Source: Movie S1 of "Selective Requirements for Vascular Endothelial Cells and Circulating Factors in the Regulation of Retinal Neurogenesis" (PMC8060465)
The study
The authors use zebrafish embryos to ask how blood vessel (endothelial) cells, blood flow and red blood cells each relate to development of the retina. In one system, cdh5:gal4; UAS:nfsB-mCherry embryos make nitroreductase fused to mCherry in endothelial cells, so the prodrug metronidazole should kill those cells.

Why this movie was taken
It is one of three movies used to check the depletion method by looking for circulating material in the eye's vessels. This embryo carries both transgenes but received only the DMSO vehicle, without metronidazole. It is alive, immobilised with tricaine in agarose, one eye facing the objective. Single panel, transmitted light (DIC), grey levels only, no fluorescence; one focal plane, 40X lens. The methods give 48 hours post-fertilization and continuous imaging for 1 min with 40 ms exposures; whether the file plays in real time is not stated. No printed clock or scale bar.

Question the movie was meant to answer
Is there material moving through the vessels of the eye in this embryo, and if so, where?

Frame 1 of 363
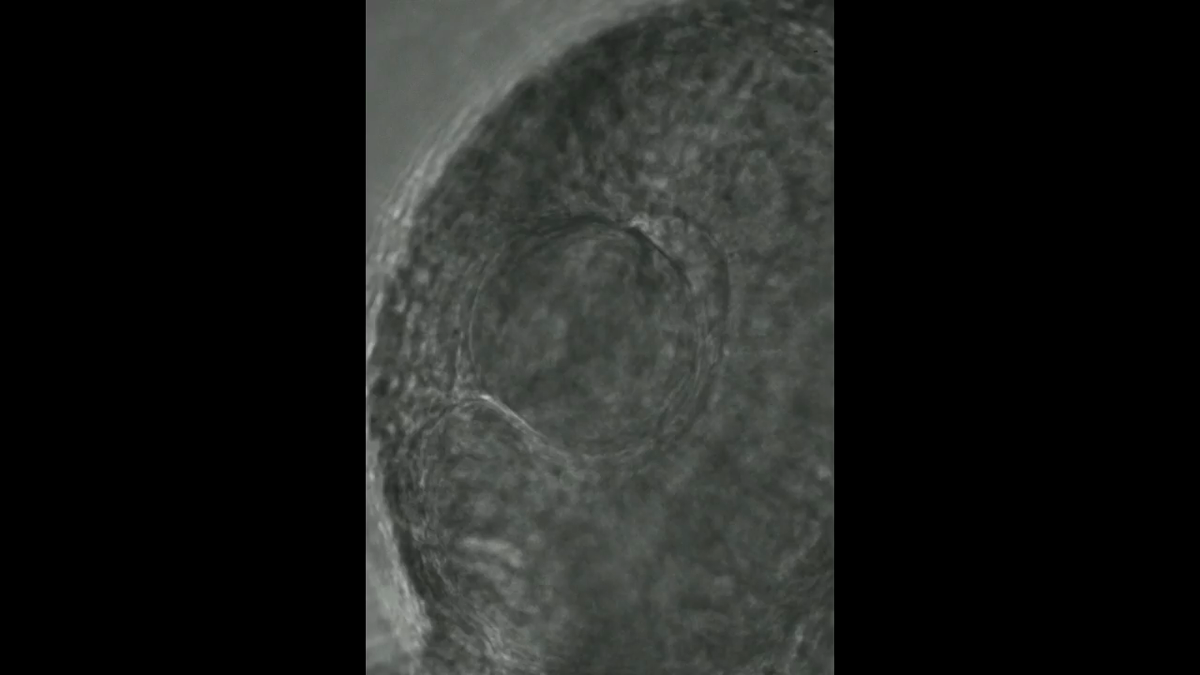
This is the eye of a living zebrafish embryo at about two days, when the lens sits within a retinal cup whose neuroepithelial cells are still dividing and differentiating. From other work, two vessel sets supply it (PMC4406013). The hyaloid artery enters through the optic fissure and branches behind the lens, and its blood leaves by a hyaloid vein through the same fissure. On the eye surface, blood enters by a nasal radial vessel, passes along a ring around the lens that is still being completed at this age, and leaves by dorsal and ventral radial vessels. The heart pushes plasma and nucleated red cells through these tubes, supplying oxygen while endothelial cells may also signal to the retina.

Here the endothelium should carry nitroreductase-mCherry, but without metronidazole there is no prodrug to convert into a toxin, so the vessels should survive. The movie tests whether this control eye is perfused, and by which route.

The tissue appears intact: the lens has a smooth, round outline, and densely packed retinal cells surround it without obvious signs of widespread death. Along one side of the lens, a second curved boundary encloses a narrow crescent of space, probably the lens–retina interface where hyaloid or ring vessels could run. A notch on the opposite side, beside a rounded lobe of retina, may be the optic fissure. Refractive-index differences alone make these borders visible, so neither vessel identity nor flow can be established yet; that requires cells changing position between frames.

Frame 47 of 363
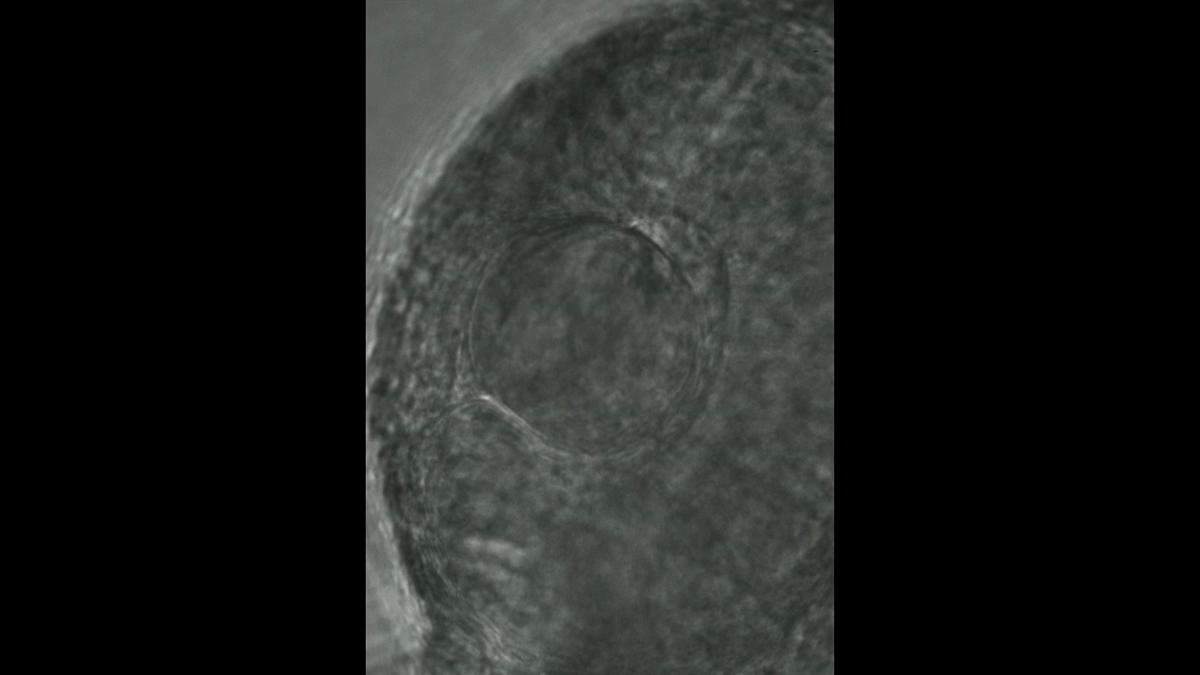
Blood is already moving through several vessels of this eye. Bodies travel from the eye margin toward the lens rim along a thin radial channel, slowing as they near the lens, where they advance about one twenty-fifth of a lens width from one distinct image to the next. Others leave the notch, follow the edge of the retinal lobe and stream away beneath it in larger steps. This pattern resembles the superficial circulation, with an inflowing nasal radial vessel and an outflowing ventral vessel or hyaloid vein at the fissure (PMC4406013), although the eye's orientation is not marked.

The wide crescent beside the lens is also perfused, probably by red cells bending light differently from plasma. Its bright and dark patches rearrange repeatedly while the lens edge and outer boundary hold still, but its contents change too much between images for a direction to be read. Mottling over the lens shifts too, probably because out-of-focus blood lies in front of or behind it. Retina between these paths keeps its architecture, so neither eye movement nor a focus change explains the travel.

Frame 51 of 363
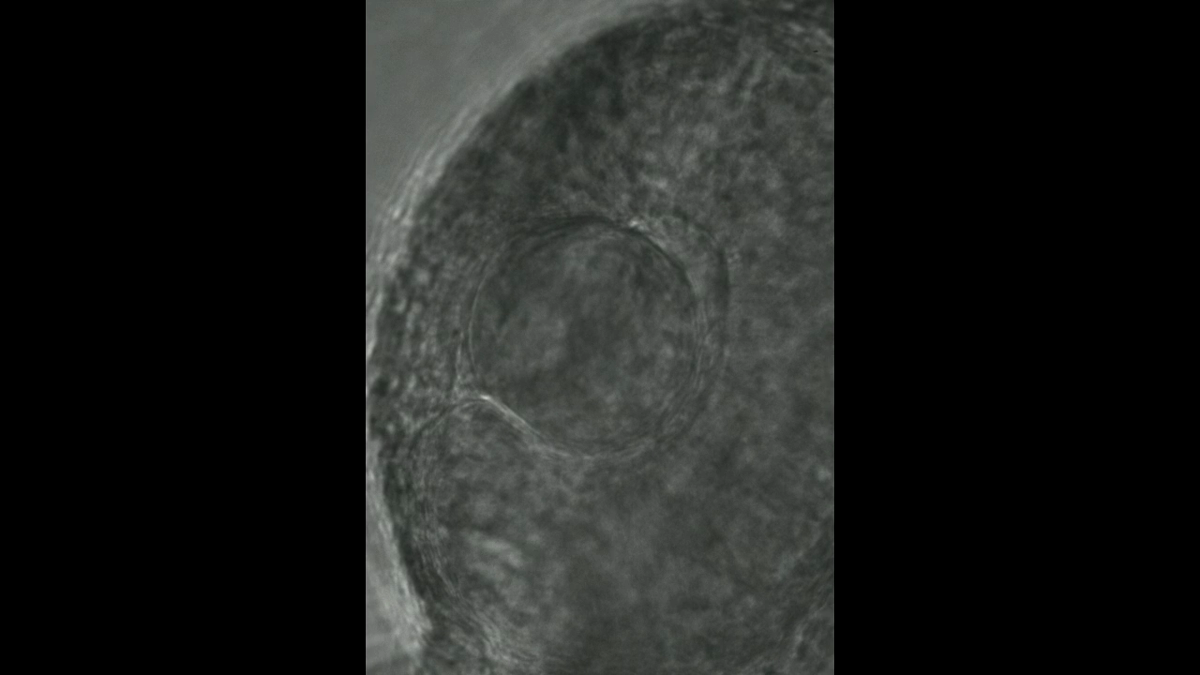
A body about the size of a blood cell occupies the crescent and is then gone, as expected if blood is moving through the space beside the lens. Soon after the interval begins, a dark oval with pale margins lies between the lens edge and the outer boundary. By the end it has disappeared, leaving the space paler and more even, while the lens edge and outer boundary stay in place. A nucleated red cell passing through and being followed by plasma would explain this, and cells fixed in the vessel wall should not vanish so quickly.

The oval is replaced between one distinct image and the next, and the file shows each image about three times, so its apparent pause is not evidence of flow stopping between heartbeats. Its path was not caught, leaving its direction unknown. Other parts of the circuit turn over at the same moments: the radial channel, the lower lens border, the edge of the retinal lobe and the streak beneath it all exchange contents. Retinal tissue between these paths keeps its arrangement, so the turnover is confined to several vessel-like routes rather than to the crescent alone.

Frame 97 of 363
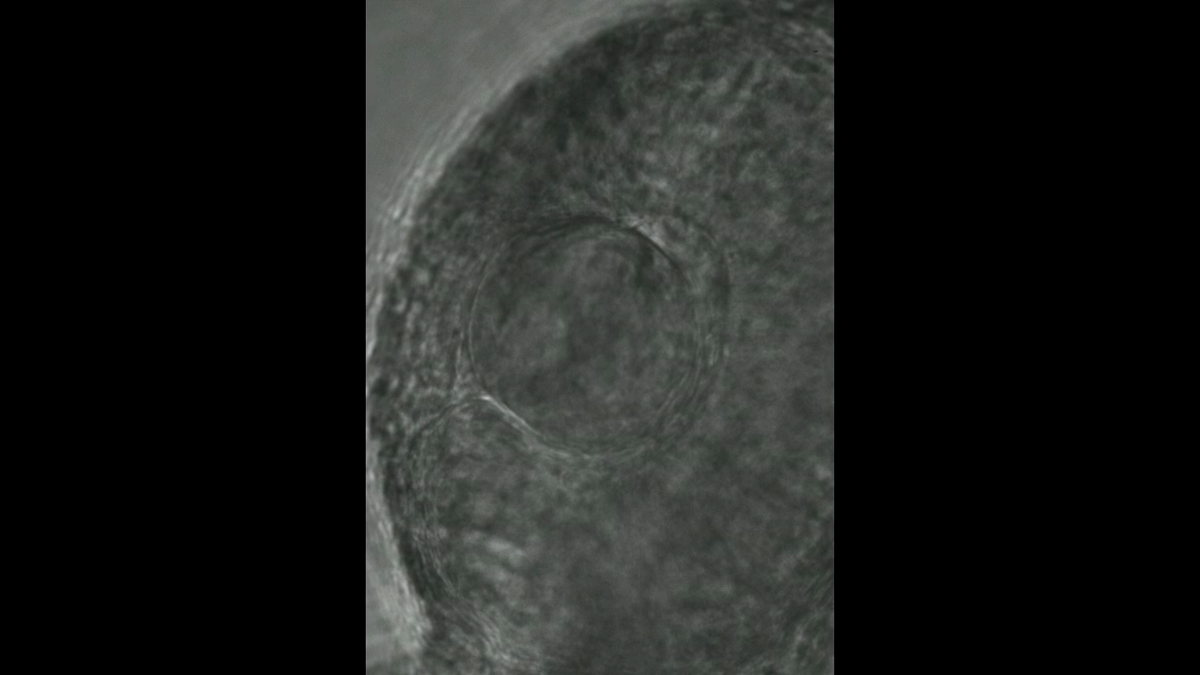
Material keeps turning over in the crescent beside the lens, so the supply of moving cells there looks sustained rather than a single passage. A small dark body sits near the lens edge early on, gives way to paler, more even contents, and a similar one appears in nearly the same place later, before the space ends filled with pale, irregular patches. Different red cells crossing one stretch of vessel would probably produce this. The thin radial channel makes that reading stronger, because bodies there keep advancing from the eye margin to the lens rim, roughly one behind another, without rocking back.

The lens border beside the crescent sharpens and then fades without shifting, probably because passing cells and plasma change the refractive step there. Where the crescent narrows around the lens, faint features creep along the border away from the wide part, at about one hundredth of a lens width per distinct image, much slower than in the radial channel. Slow cells or plasma in a narrow, perhaps still-forming part of the ring vessel could cause this. A small cluster just outside the outer boundary stays fixed, which argues against eye movement. Direction within the wide crescent is still unresolved.

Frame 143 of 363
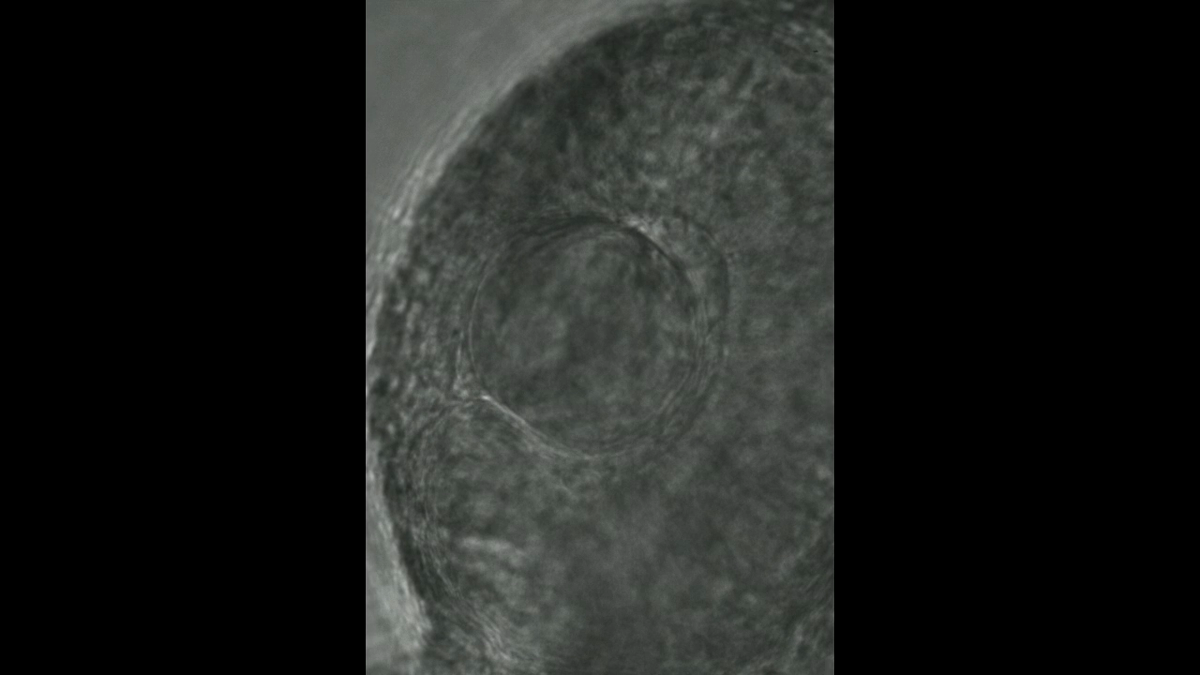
Red cells become scarce for a while at the notch and the adjoining edge of the retinal lobe, although the rest of the eye stays perfused. Cells pass there at first, then from about frame 114 to 138 this stretch is nearly still, and passage resumes just before the interval ends. The streak beneath the lobe, farther along the same path, stays even and bright for a time near the end, as expected if a stretch of cell-poor plasma reached it later. Bodies continue toward the lens in the radial channel during the gap, so the heart has not stopped; red cells are probably being shared unevenly among branches.

The wide crescent also keeps exchanging its contents. They go from smooth and pale to patchy, dark bodies lie partway along, close to the lens edge, and paler material replaces them, all without swelling or collapse of the space. Farther around the lens, fine streaks parallel to its edge persist, while fainter features continue to creep along them away from the wide crescent. The retina between the vessels shows no comparable exchange. From other work, zebrafish retina has no vessels within its layers (PMC2169232), so its cells depend on diffusion from these surrounding vessels.

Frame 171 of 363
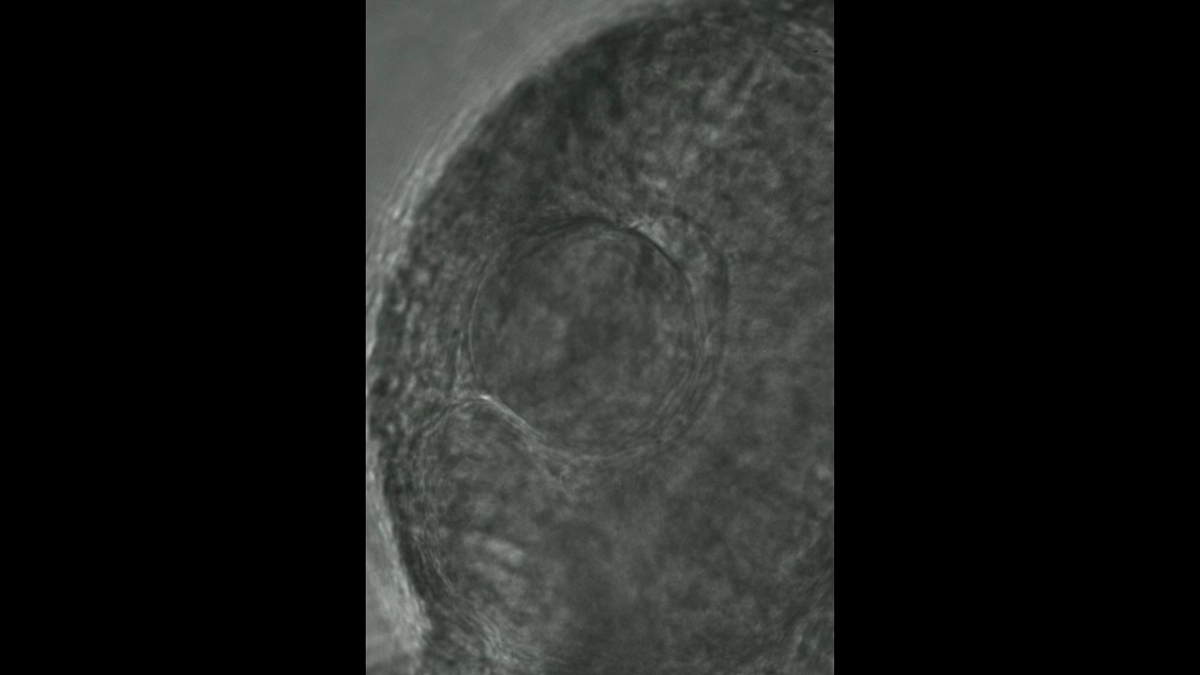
A burst of blood cells crosses the wide part of the crescent, with several occupying it together rather than passing only in single file. Two or more dark, rounded bodies separated by paler material appear between the lens edge and outer boundary early on. They are soon gone, leaving smoother contents that become mottled again and end pale near the lens rim. That suggests a lumen, or overlapping channels, broader than one red cell, with plasma between the cells. The burst begins when the radial channel holds few bodies, so these cells probably reach the crescent by another branch. They cannot be matched reliably between images, so their direction remains unresolved.

Where the crescent narrows, a small bright curved feature becomes clearer and then stays put. It is more likely a vessel wall or fold than circulating blood, although faint features beside it do move slowly along the lens. Near the presumed fissure, cells have resumed their course around the lobe's edge, and bodies beneath the lobe move away from the eye margin in steps of about one fifth of a lens width. The changing border and streaks there therefore report flow, since neighbouring tissue neither shifts nor loses focus.

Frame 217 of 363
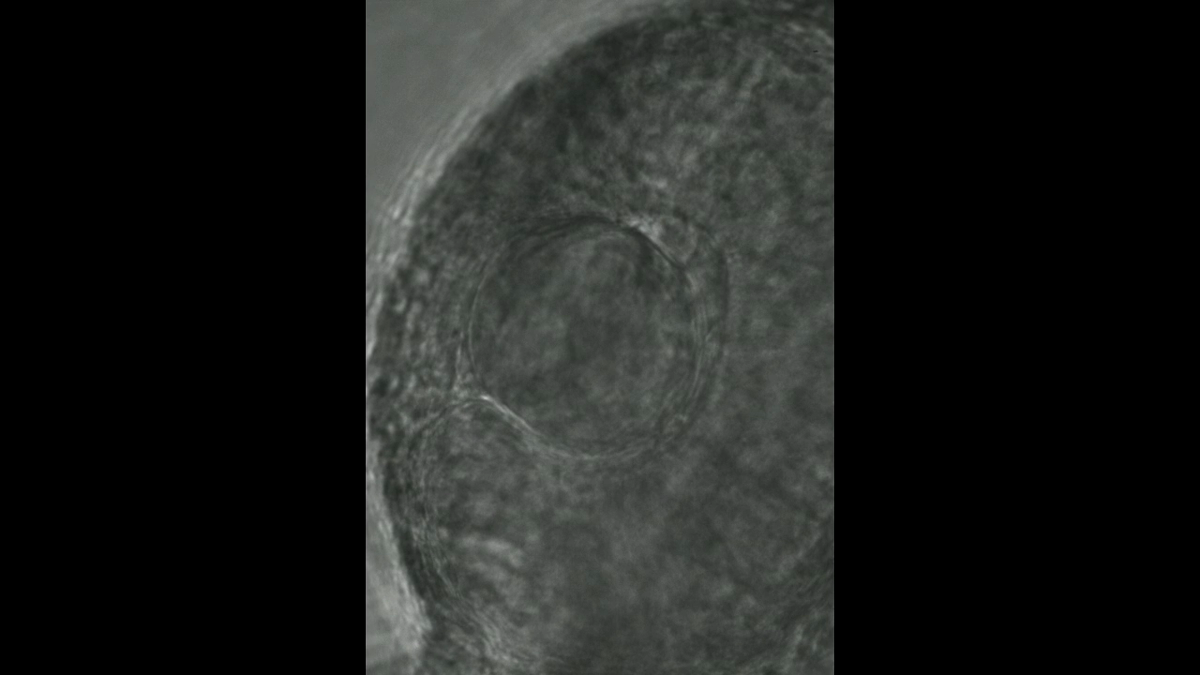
Blood cells are probably still moving through the wide part of the crescent, and a rounded body with a pale rim becomes clear there at the end. It lies between the lens edge and the outer boundary, where there were only irregular pale patches before. It spans roughly one sixth of the lens width, more than the small dark bodies seen earlier, so it may be a cell out of focus or two cells overlapping; a loop of vessel wall could look similar. In the image before, a dark body lay farther from the lens-rim end of the crescent, which hints at movement toward that end.

The radial channel delivers few bodies during this interval, but those present still approach the lens, and cells continue around the retinal lobe. In the tissue between the lens and the eye margin, paired streaks brighten and fade several times, not just once. Since neighbouring tissue stays in focus, out-of-focus blood in another radial vessel, perhaps a draining one, is the likeliest cause. Where the crescent narrows, the curved feature stays put, but the streaks beside the lens sharpen and creep away from the wide crescent, so slow flow there is likely.

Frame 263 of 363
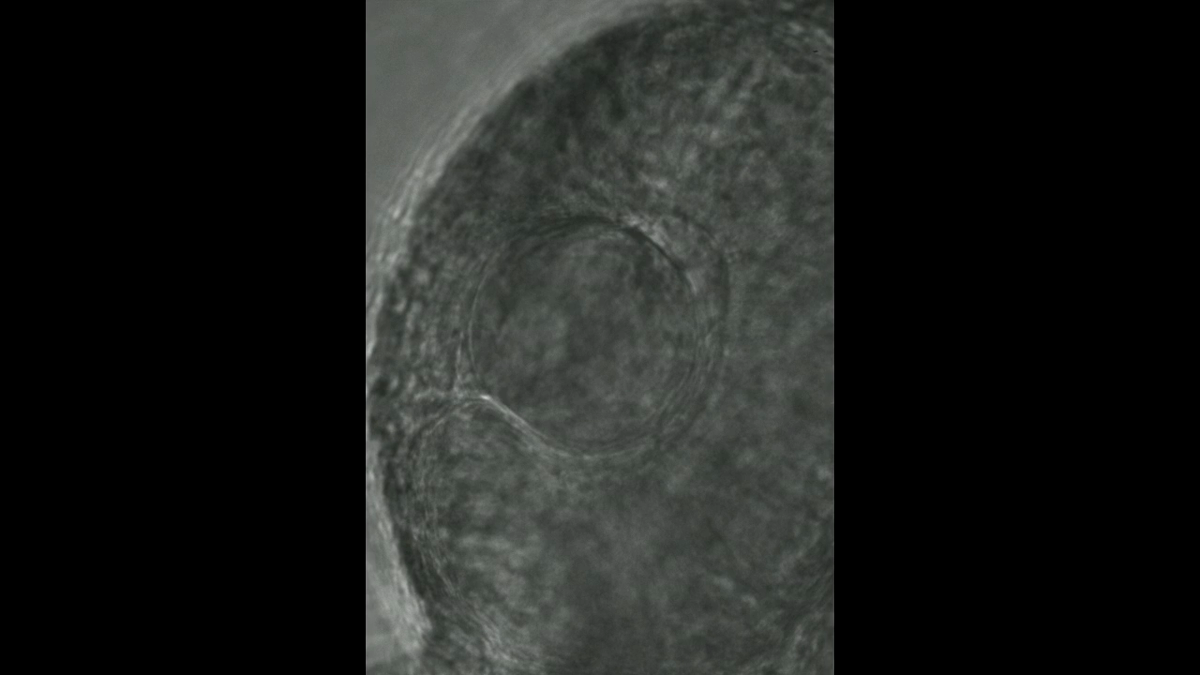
The pale-rimmed body near the lens rim was probably circulating blood: its outline breaks up in the next distinct image and is lost in the one after. Rounded bodies form again at nearly the same place later, but each lasts only an image or two, which a fixed loop of vessel wall would not do while the lens edge and outer boundary hold still. Dark bodies appear more than once near the middle of the crescent and are followed, an image or two later, by similar bodies nearer its lens-rim end. Red cells therefore probably move toward that end, although no single cell is identified with certainty.

Bodies arrive several times along the radial channel, always travelling toward the lens rim. Where the crescent narrows, the curved feature stays fixed while faint streaks move slowly along the lens. In the lobe near the presumed fissure, bodies stream along the pale streaks away from the eye margin, about one fifth of a lens width per distinct image. Their brightening and dimming is therefore blood passing out of focus, which establishes a second perfused route, probably leaving the lens by the fissure.

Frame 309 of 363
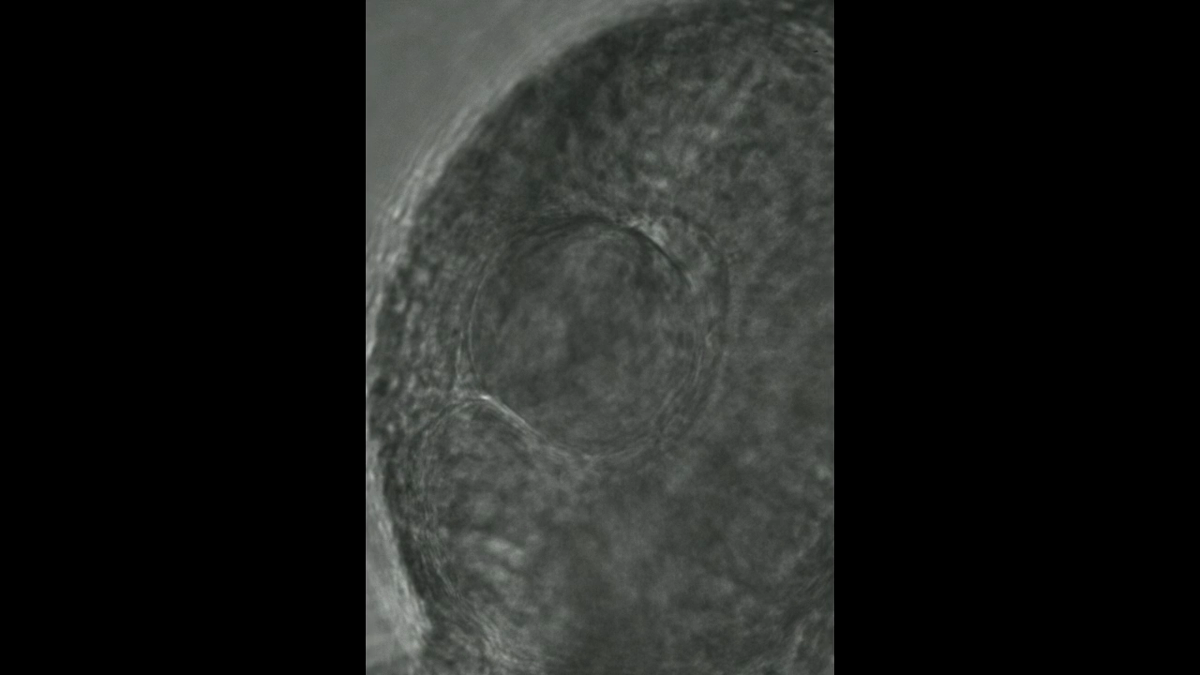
Red cells are probably still crossing the wide part of the crescent, in uneven numbers: its contents are pale and fairly even at first, then dark, rounded bodies with pale gaps fill it from midway on. The bodies change shape and arrangement in each new image. A small dark body lies near the middle of the crescent, larger ones follow, and by the end a rounded body lies nearer the lens-rim end, so passage toward that end is more likely than cells lingering. A run of plasma followed by several cells would explain this.

The radial channel is almost empty from about frame 276 to 300, just when the crescent fills. The crescent's cells therefore probably come from another branch, perhaps a hyaloid vessel, and the two streams would meet at the lens rim. A body reappears in the radial channel near the end, again moving toward the lens.

Both borders and the small cluster outside them hold their places, so eye movement is an unlikely cause. Where the crescent narrows, the small curved feature changes contrast without travelling, which favours a wall or fold, but faint streaks beside it continue to creep along the lens. Cells also keep leaving around the retinal lobe, so flow is not limited to the crescent.

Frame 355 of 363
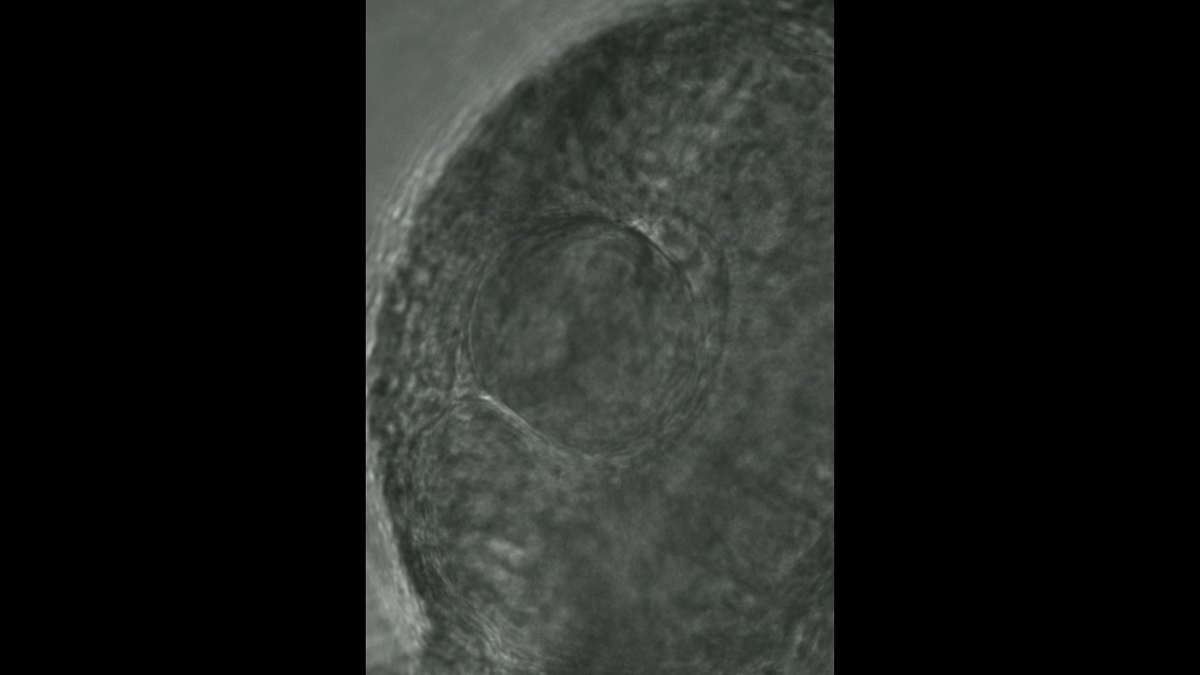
Blood cells are probably still entering and leaving the wide part of the crescent as the recording nears its end. The dark bodies seen earlier give way to paler, less structured contents. A dark oval then appears near the middle of the crescent at about frame 349, is slanted and nearer the lens-rim end one image later, and is followed by two rounded, dark-centred bodies with pale margins. This sequence weakens the idea of lingering cells or fixed wall folds and suggests movement toward the lens-rim end. A brief focus shift is less likely, because both borders hold.

The bright wedge at the lens rim persists, so part of it is probably a fixed tissue interface, but it lies where the radial channel reaches the lens. That channel is empty early in the interval and then carries bodies toward the wedge again. Where the crescent narrows, the curved feature only varies in contrast, while faint streaks keep travelling slowly along the lens. Cells also continue around the retinal lobe and away beneath it. This untreated control eye is therefore perfused by several routes, as expected with surviving endothelium.

